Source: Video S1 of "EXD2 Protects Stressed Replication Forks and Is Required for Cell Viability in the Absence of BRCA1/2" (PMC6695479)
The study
The authors ask whether EXD2, a 3'-5' exonuclease, has a part in how cultured human cells respond to stalled DNA replication and DNA damage. They use replication-fork assays, EXD2-deficient cells and live imaging.

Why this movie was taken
It belongs to the laser micro-irradiation experiments. Living cells express EXD2 fused to GFP (green; brightness reports where the tagged protein is). The paper's GFP-EXD2 line is U2OS, though the line is not restated for this movie. A 365 nm pulsed laser damages DNA in a small region of interest (4 × 20 pixels at 0.16 µm per pixel, about 0.6 × 3.2 µm) inside a nucleus. Imaging is by spinning disk microscope, 60x oil objective, at 37°C. Images were taken before and at intervals after targeting; the moment of firing and the targeted site are not marked in the frames seen. Single panel, one channel. The red clock (read as h:min:s) runs from 0 to about 8 min 40 s. No scale bar is visible.

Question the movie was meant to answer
Does the distribution of GFP-EXD2 in the cell change after laser damage to the DNA, and if so where and when?

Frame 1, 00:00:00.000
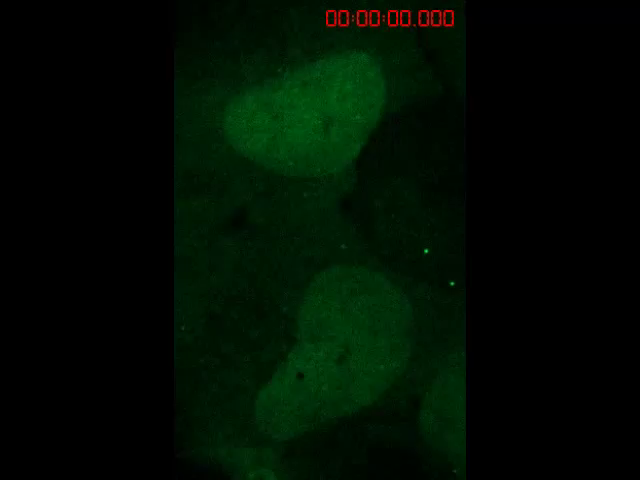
These living human cells, probably U2OS, carry EXD2 fused to GFP, so brightness reports where the tagged nuclease is, not whether it is cutting DNA. EXD2 digests DNA strands from their 3' ends. Earlier work links it to the resection of double-strand breaks, in which one strand is trimmed back to leave single-stranded DNA for homologous recombination. Other studies place much of the endogenous protein at mitochondria, so where the fusion sits matters here. The 365 nm laser will produce a mixture of DNA lesions in a narrow nuclear stripe. If EXD2 binds the lesions or the repair proteins gathered there, mobile molecules should be captured and the stripe should brighten against the surrounding nucleoplasm.

At time zero, GFP-EXD2 is spread diffusely through two whole nuclei and a third at the field's edge, with only faint signal in the cytoplasm. Small dark patches mark nuclear regions it largely avoids, possibly nucleoli. One nucleus is brighter than its neighbour, probably because it expresses more fusion protein. The two bright puncta lie outside these nuclei and could be protein aggregates or debris; their identity is unclear. Neither nucleus contains a stripe of enrichment, so this frame serves as the baseline, with no sign yet of a response to damage.

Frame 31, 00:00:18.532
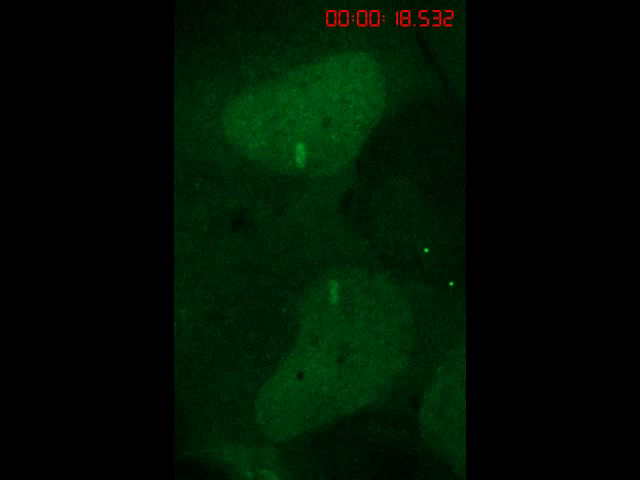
GFP-EXD2 is being captured at damaged DNA in both whole nuclei, within seconds. The laser probably fired between about 1 and 8 s: by 8.3 s the tagged protein has dimmed in the lower part of the upper nucleus and the upper part of the lower one, most likely because the pulse bleached GFP there. No stripe is visible yet. By 13.5 s a narrow stripe has formed within each dimmed region, and both are stronger at 18.5 s. The surrounding nucleoplasm has partly refilled, as expected if unbleached EXD2 diffuses freely and some of it is held at lesions.

The delayed growth argues against instant laser-induced autofluorescence. The brighter nucleus has the stronger stripe, perhaps because it holds more fusion protein. Such speed suggests binding to lesions or early-arriving factors, possibly PARP-dependent, rather than to extensively resected DNA, which usually takes minutes to form. Capture does not show that EXD2 is cutting DNA.

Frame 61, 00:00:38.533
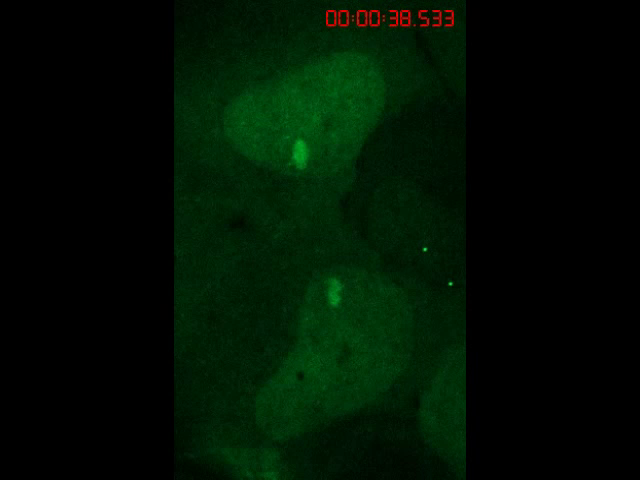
Both damaged nuclei keep accumulating GFP-EXD2 at their lesions, and the protein now occupies a wider zone. Between 18.5 and 38.5 s each stripe brightens steadily and becomes roughly half again as wide, while lengthening only slightly, so the enrichment it holds about doubles. Arrival therefore still outpaces release, with no plateau clearly reached.

The widening is probably damaged chromatin loosening and expanding. In other work, labelled chromatin domains expand within seconds to minutes of laser damage, and this relaxation depends on PARP1 activity (PMC12913851). EXD2 could also be filling weaker binding sites at the edges of the damage, or following a spreading repair signal such as poly(ADP-ribose); one marker cannot separate these. The edges have become uneven, and the lower nucleus's stripe is notched, which suggests that binding follows local chromatin structure.

The nucleoplasm beside each stripe has regained about its pre-damage level relative to the rest of its nucleus. The area near the upper stripe was already a little dimmer before damage, so its lower brightness no longer shows bleaching or local depletion. Free EXD2 therefore refills a bleached region within about half a minute, as a mobile protein would. The third nucleus, at the field's edge, shows no stripe in its visible part, consistent with recruitment being local to damage.

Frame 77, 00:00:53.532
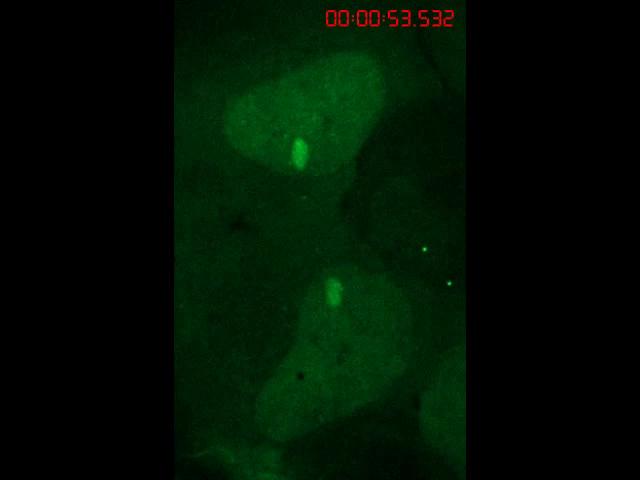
Both damaged nuclei keep GFP-EXD2 concentrated at their lesions, but the fast phase of recruitment is slowing. Between 38.5 and 53.5 s the enrichment held by each stripe rises by roughly 10-30%, after doubling in the preceding 20 s. Peak brightness slows most. The upper stripe hardly widens, while the lower one still broadens by about a fifth, so EXD2 is still reaching new ground there. Release is probably beginning to balance arrival at the stripe's centre as binding sites fill, while damaged chromatin continues to open at the margins. A stable centre need not mean immobile protein: molecules could be exchanging continuously, which only a bleaching test of the stripe would show.

In the lower nucleus, EXD2 fills the notch in its stripe by about 48 s, leaving a smoother oval. The notch therefore probably did not mark a lasting chromatin barrier, as I suggested earlier; binding there may have lagged, or the chromatin may have shifted or opened.

The nucleoplasm still holds plenty of EXD2, so only part of the pool has been captured. The protein remains confined near the targeted sites rather than spreading across the nucleus.

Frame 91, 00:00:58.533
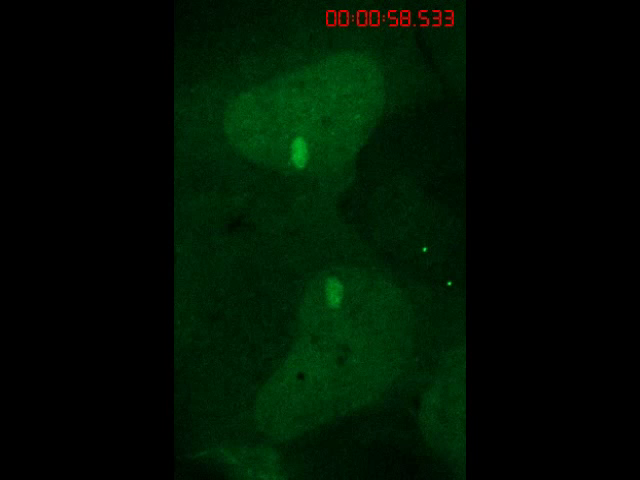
Both damaged nuclei hold GFP-EXD2 at their lesions with little further net gain, which supports the slowing seen in the last note. Over these 5 s, each stripe keeps its place and nearly the same brightness, and any widening is slight and close to the difference expected between two single images. Arrival and release are therefore probably near balance, although a slow rise could still be hidden at this scale.

EXD2 is not yet visibly leaving the damage, about 50 s after the probable laser pulse. Its binding sites, whether broken DNA or early repair factors, therefore seem to persist or to be renewed as fast as they are lost. The dark patches in the lower nucleus look a little clearer and the upper nucleus's lower border less distinct, but a small focus change could do this, so I would not read it as EXD2 redistributing.

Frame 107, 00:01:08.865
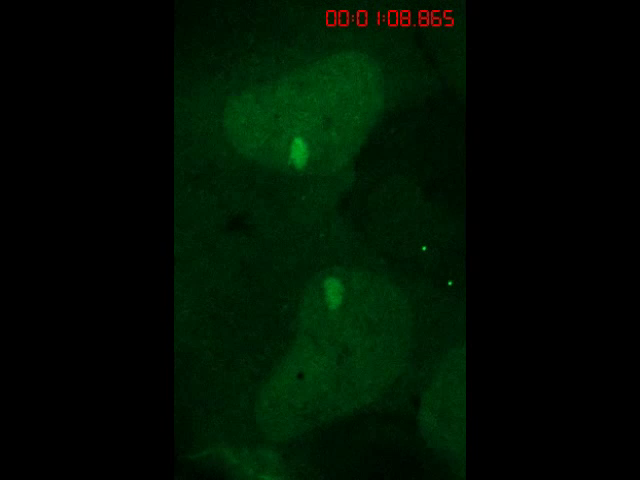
Both damaged nuclei keep GFP-EXD2 concentrated at their lesions, now about a minute after the probable laser pulse, and the lower one is still slowly adding to it. Peak brightness barely changes over these 10 s, but the lower stripe grows wider and slightly longer, covering about 15% more area; any growth of the upper one is smaller. EXD2 is therefore near balance at the centre of each stripe while the occupied zone expands. Damaged chromatin may still be opening, or weaker sites at its margins may be filling. A fixed, tightly bound population at the centre would look the same as one in balanced exchange.

The upper nucleus's stripe has a small spur at its lower edge, clear in two separate exposures. It lies where a faint speck of GFP-EXD2 was already visible before the laser fired, so it is probably that speck touching the widened stripe rather than EXD2 following irregular damaged chromatin.

The slight final dimming affects nuclei and cytoplasm alike within about 0.3 s, so it probably reflects imaging rather than EXD2 leaving the damage. The third nucleus still shows no stripe in its visible part.

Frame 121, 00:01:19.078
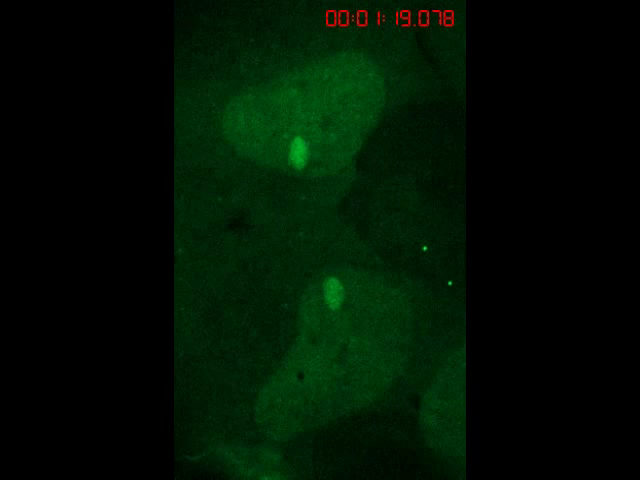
Both damaged nuclei still hold GFP-EXD2 at their lesions about 70 s after the probable laser pulse, and the lower stripe is still creeping outward. Set against the exposures a few seconds before the last general dimming, each stripe keeps its place and peak brightness in this one new time point. The lower one covers about 8% more area, and the upper one perhaps 5%, which is close to the difference expected between single images. Arrival and release are near balance in the upper nucleus, while the lower one probably still gains a little EXD2 at its margins.

Both stripes now have smoother outlines, and the small spur on the upper one is less distinct, which fits EXD2 filling in the margins of the damaged chromatin, though a small focus shift could do the same.

The nucleoplasm brightens only as the cytoplasm does, recovering from the general dimming. The bleached areas had already refilled by about 38 s, so this is not further mixing of unbound EXD2.

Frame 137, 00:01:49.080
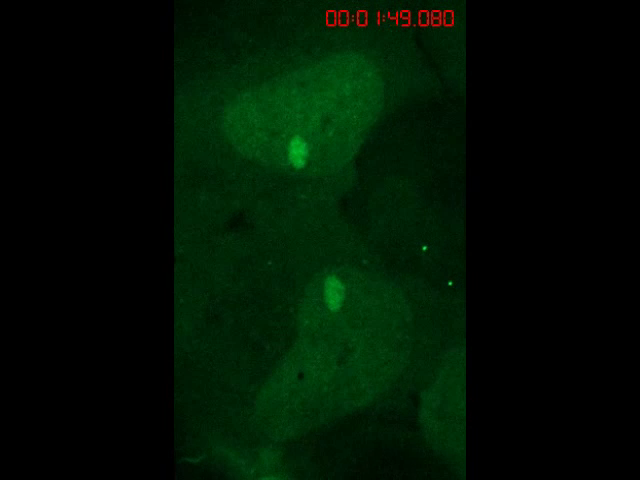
Both damaged nuclei keep GFP-EXD2 at their lesions about 100 s after the probable laser pulse, and accumulation is now levelling off. Over these 30 s, with three new time points, the upper stripe changes little, while the lower one gains roughly 10-15% in total enrichment, mostly by 1 min 39 s, and covers slightly more area. The upper nucleus thus reaches balance between arrival and release a little sooner than the lower one. Binding sites must be persisting or being renewed. In other human cells, many factors recruited through poly(ADP-ribose) peak early and then leave over several minutes as the polymer is degraded, so persistence this far does not yet separate that route from direct binding to broken DNA.

The upper stripe's edge alternates between smooth and slightly lobed, probably through focus or noise. The slow broadening since 38 s shows that the occupied zone kept expanding for over a minute after the fastest recruitment ended, and it is now nearly finished. Plenty of EXD2 remains in the nucleoplasm, so protein supply has not run out. That could mean few available sites, but weak or rapidly exchanging binding would also leave much of the protein free.

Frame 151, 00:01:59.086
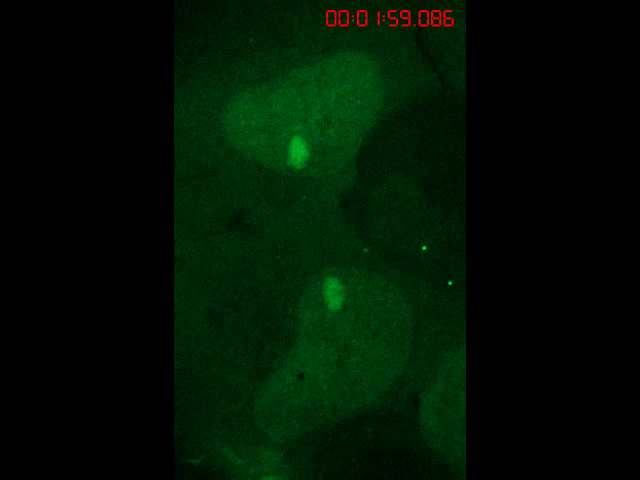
Both damaged nuclei still hold GFP-EXD2 at their lesions almost two minutes after the probable laser pulse, with no clear net gain or loss over these 10 s. Each stripe keeps its place, length and approximate contrast with the nucleoplasm, so the binding sites are still present or being renewed, and the slow departure expected if they were being lost is not yet visible.

The one new time point shows a smoother upper stripe with a small projection at its lower end, and a lower stripe that looks a little narrower toward its base. The EXD2-poor patches fade in both nuclei at the same moment, and a faint round outline, perhaps a weakly expressing nucleus, becomes clearer in the dim neighbouring cell. A slight focus shift explains these together better than EXD2 entering nucleoli or leaving damaged chromatin.

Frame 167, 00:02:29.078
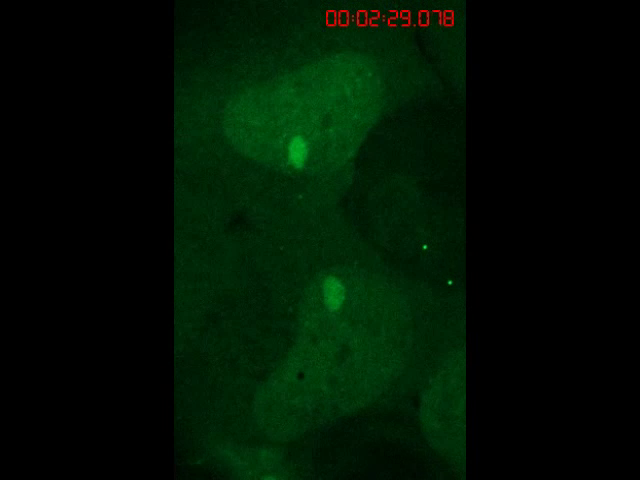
Both damaged nuclei still hold GFP-EXD2 at their lesions about 2 min 20 s after the probable laser pulse, with no clear net gain or loss over these 30 s. Across three new time points each stripe keeps its place, size and approximate contrast with the nucleoplasm, so the plateau has now lasted close to a minute since the slow early gain ended. EXD2's binding sites are being lost no faster than they are renewed, although slow departure of a poly(ADP-ribose)-dependent pool could still begin later.

The EXD2-poor patches reappear in both nuclei while the lower nucleus's outer border fades. This supports the focus shift proposed in the last note and argues against EXD2 having entered those patches. The lower stripe's base rounds out again, so its brief narrowing was probably not loss of protein from chromatin. Faint specks in the upper nucleus vary between time points, too weakly to count as new repair foci.

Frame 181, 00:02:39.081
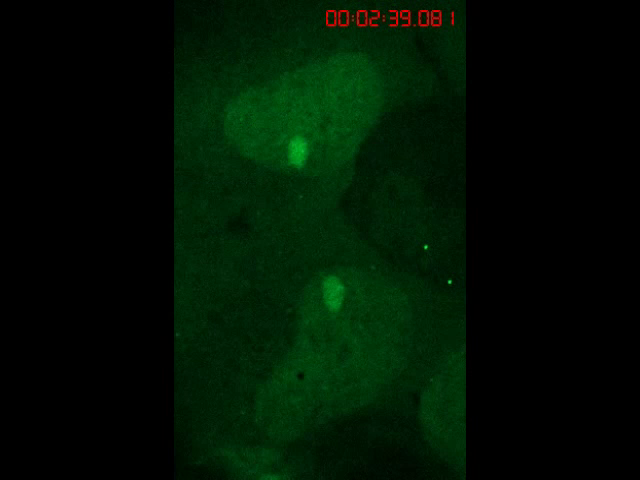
Both damaged nuclei still hold GFP-EXD2 at their lesions about two and a half minutes after the probable laser pulse, with no clear net gain or loss over these 10 s. Each stripe keeps its place and approximate contrast with the nucleoplasm in the one new time point, so binding sites are still present or being renewed.

The lower stripe again tapers toward its base, while the EXD2-poor patches soften and that nucleus's outer border sharpens. The same taper accompanied fading patches at about two minutes and then reversed, so a slight focus shift is again more likely than EXD2 leaving that end. The damaged chromatin is probably a volume whose outline differs with depth, which makes small shape changes poor evidence for release or spreading. The third nucleus still shows no stripe in its visible part, so enrichment remains local to the damaged sites.

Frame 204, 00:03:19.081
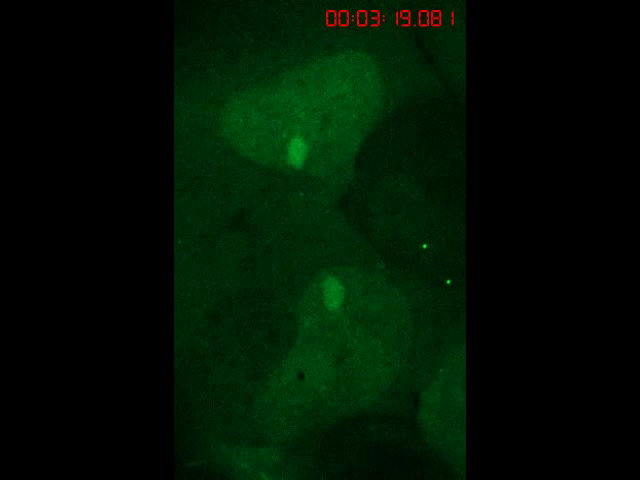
Both damaged nuclei still hold most of the captured GFP-EXD2 about 3 min 10 s after the probable laser pulse, but the plateau has ended and net loss has begun. Over these 40 s, with four new time points, the upper stripe's contrast with its nucleoplasm falls at every step, by almost a fifth in all. The lower stripe holds steady for about 20 s and then drops by a similar amount. Each stripe keeps its place and size, and the nucleoplasm does not dim. Release of EXD2 therefore now outpaces arrival, perhaps because early binding sites such as poly(ADP-ribose) are being degraded or some lesions are being repaired.

Bleaching is a poor explanation: the nucleoplasm, the cytoplasm and the two bright puncta receive the same illumination and keep their brightness. Both nuclear borders soften, so a focus shift may add to individual steps, but it would not easily give a steady fall in one nucleus and a later one in the other. Neither stripe spreads as it dims, so EXD2 leaves the damaged chromatin in place rather than smearing outward.

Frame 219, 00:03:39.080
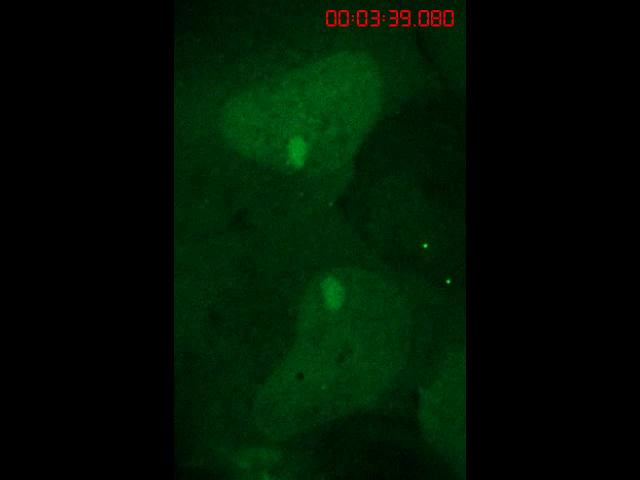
Both damaged nuclei still hold GFP-EXD2 at their lesions about 3.5 min after the probable laser pulse, and the upper one continues to lose it. In the two new time points over these 20 s, the upper stripe's contrast with its nucleoplasm falls by about another tenth, while the lower stripe stays nearly level after its recent drop. Both keep their place and length. Release therefore still exceeds arrival in the upper nucleus, though slowly, and most binding sites in both nuclei are still present or being renewed.

The upper stripe becomes more ragged, with a small projection at its lower end in both new time points. That projection sits where a faint speck was visible before damage, so it probably shows again as the stripe over it dims, rather than marking unevenly opened chromatin. An EXD2-poor patch in the lower nucleus also sharpens and a faint cytoplasmic speck appears near the upper nucleus, so focal depth may contribute to the raggedness. The third nucleus still shows no stripe in its visible part.

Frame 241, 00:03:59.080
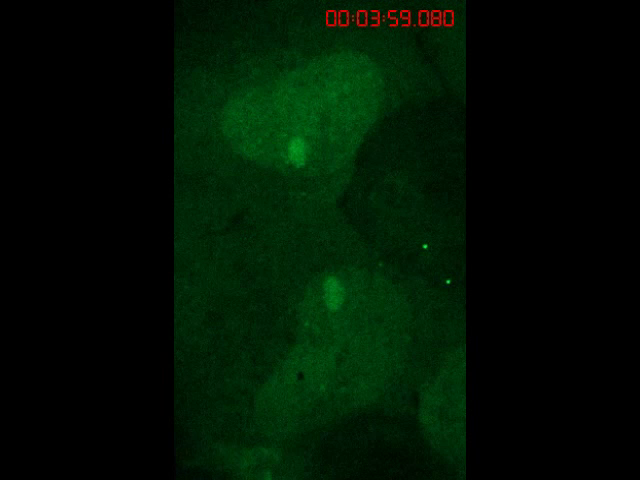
Both damaged nuclei still hold GFP-EXD2 at their lesions almost 4 min after the probable laser pulse, with a slight further loss over these 20 s. In the two new time points each stripe keeps its place and the enrichment slips by roughly 5% in each, a step close to the scatter between single images but in the same direction as before. Since the plateau, contrast with the nucleoplasm has fallen by about 30% in the upper nucleus and 25% in the lower one. Release is therefore ahead of arrival, yet most binding sites are still occupied or being renewed. A decline on this scale is compatible with binding through poly(ADP-ribose): in other work, the poly(ADP-ribose)-dependent factor PLK1 stayed at laser damage for minutes before dispersing (PMC8287952).

The upper stripe's ragged edge smooths, an EXD2-poor patch in the lower nucleus fades and different faint specks appear. This favours a focus change over thinning at the chromatin margins as the cause of the raggedness. The new specks are too faint and transient to count as new repair foci.

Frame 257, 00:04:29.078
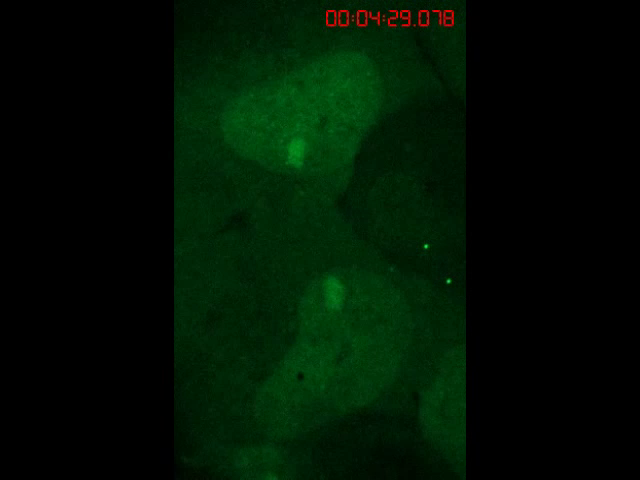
Both damaged nuclei still hold GFP-EXD2 at their lesions almost 4.5 min after the probable laser pulse, and slow net release continues in both. Over these 30 s, with three new time points, each stripe keeps its place but its total enrichment falls by roughly 15%, against a nucleoplasm that changes little. This is as expected if binding sites are being lost through repair or turnover of early factors. When the loss began, the nuclear borders were softening. Here they end sharper and the EXD2-poor patches are clearer, so general blur is not the explanation. The puncta outside the nuclei keep their brightness, which argues against bleaching.

The upper stripe becomes more angular, with a lower corner at the site of the faint speck seen before damage, so the corner need not reflect damaged chromatin. Neither stripe spreads or breaks into separate foci, so the remaining EXD2 stays confined to the original damaged chromatin.

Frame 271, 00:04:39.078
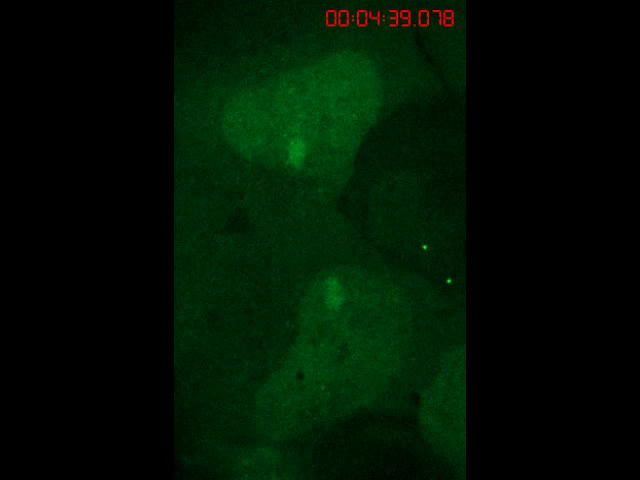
Both damaged nuclei still hold GFP-EXD2 at their lesions about 4.5 min after the probable laser pulse, and this single new time point, 10 s later, fits the continuing slow loss. The lower stripe's contrast with its nucleoplasm drops by about a tenth and its outline is more ragged, as release could produce; the upper one changes little.

One image cannot carry much weight: the upper nucleus's lower border and its EXD2-poor patch fade at the same moment, while the faint round outline in the dim neighbouring cell becomes clearer, which points to a different focal depth. The upper stripe's angular corner has softened, in keeping with a faint neighbouring speck whose visibility varies rather than lasting chromatin structure. Many binding sites still persist or are renewed, and net release remains slow. A new faint speck in the lower nucleus is too weak to call a repair focus.

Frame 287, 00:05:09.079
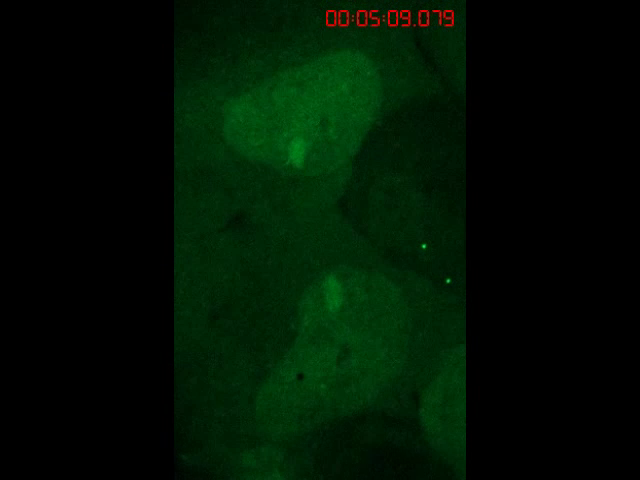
Both damaged nuclei still hold GFP-EXD2 at their lesions about 5 min after the probable laser pulse, but each has now lost roughly half of its plateau contrast. Over these 30 s, with three new time points, each stripe keeps its place and ends dimmer, by about 15% in the upper nucleus and 10% in the lower, while the nucleoplasm changes little. The nuclear borders and EXD2-poor patches end sharper, so simple blur does not explain the dimming. Bleaching does not either, because the nucleoplasm, cytoplasm and bright puncta keep their brightness. The lower stripe broadens before ending narrower, as slightly different depths through the same damaged chromatin could produce.

A small projection at the upper stripe's lower end appears in all three new time points. It stays at the site of the faint speck that preceded damage and stands out more as the stripe fades, so it probably is that speck rather than an extension of damaged chromatin. About half of the binding capacity persists or is renewed; this slow loss alone cannot distinguish repair from turnover of early factors.

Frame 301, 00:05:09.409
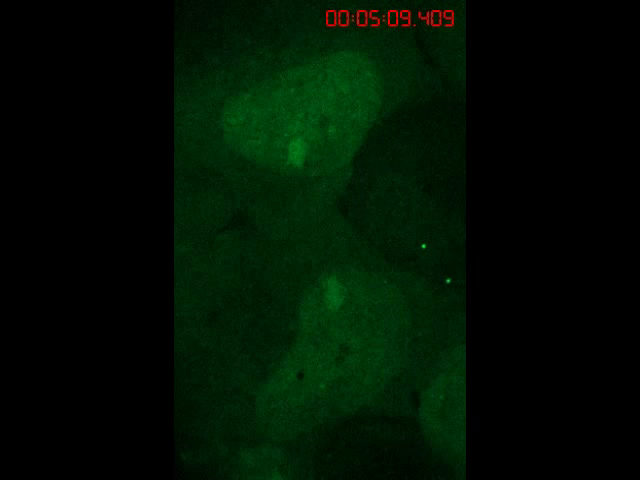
Both damaged nuclei still hold GFP-EXD2 at their lesions, with no convincing redistribution in the 0.33 s since the last exposure. Stripes, nucleoplasm and surrounding cytoplasm all dim together by about a tenth, as they did near 1 min 9 s. Captured EXD2 leaving chromatin would lower the stripes and, if anything, add to the nucleoplasm, so the drop is better explained by imaging conditions. A step this fast shows why single exposures say little about release. The slow loss rests instead on the stripes' sustained fall relative to their nucleoplasm since about 2 min 40 s, and that ratio does not change here.

The projection at the upper stripe's lower end looks smaller but stays at the same site, as a faint speck in a dimmer image would. Faint specks now dot both damaged nuclei and the undamaged-looking third nucleus, which argues against their being damage-specific repair foci.

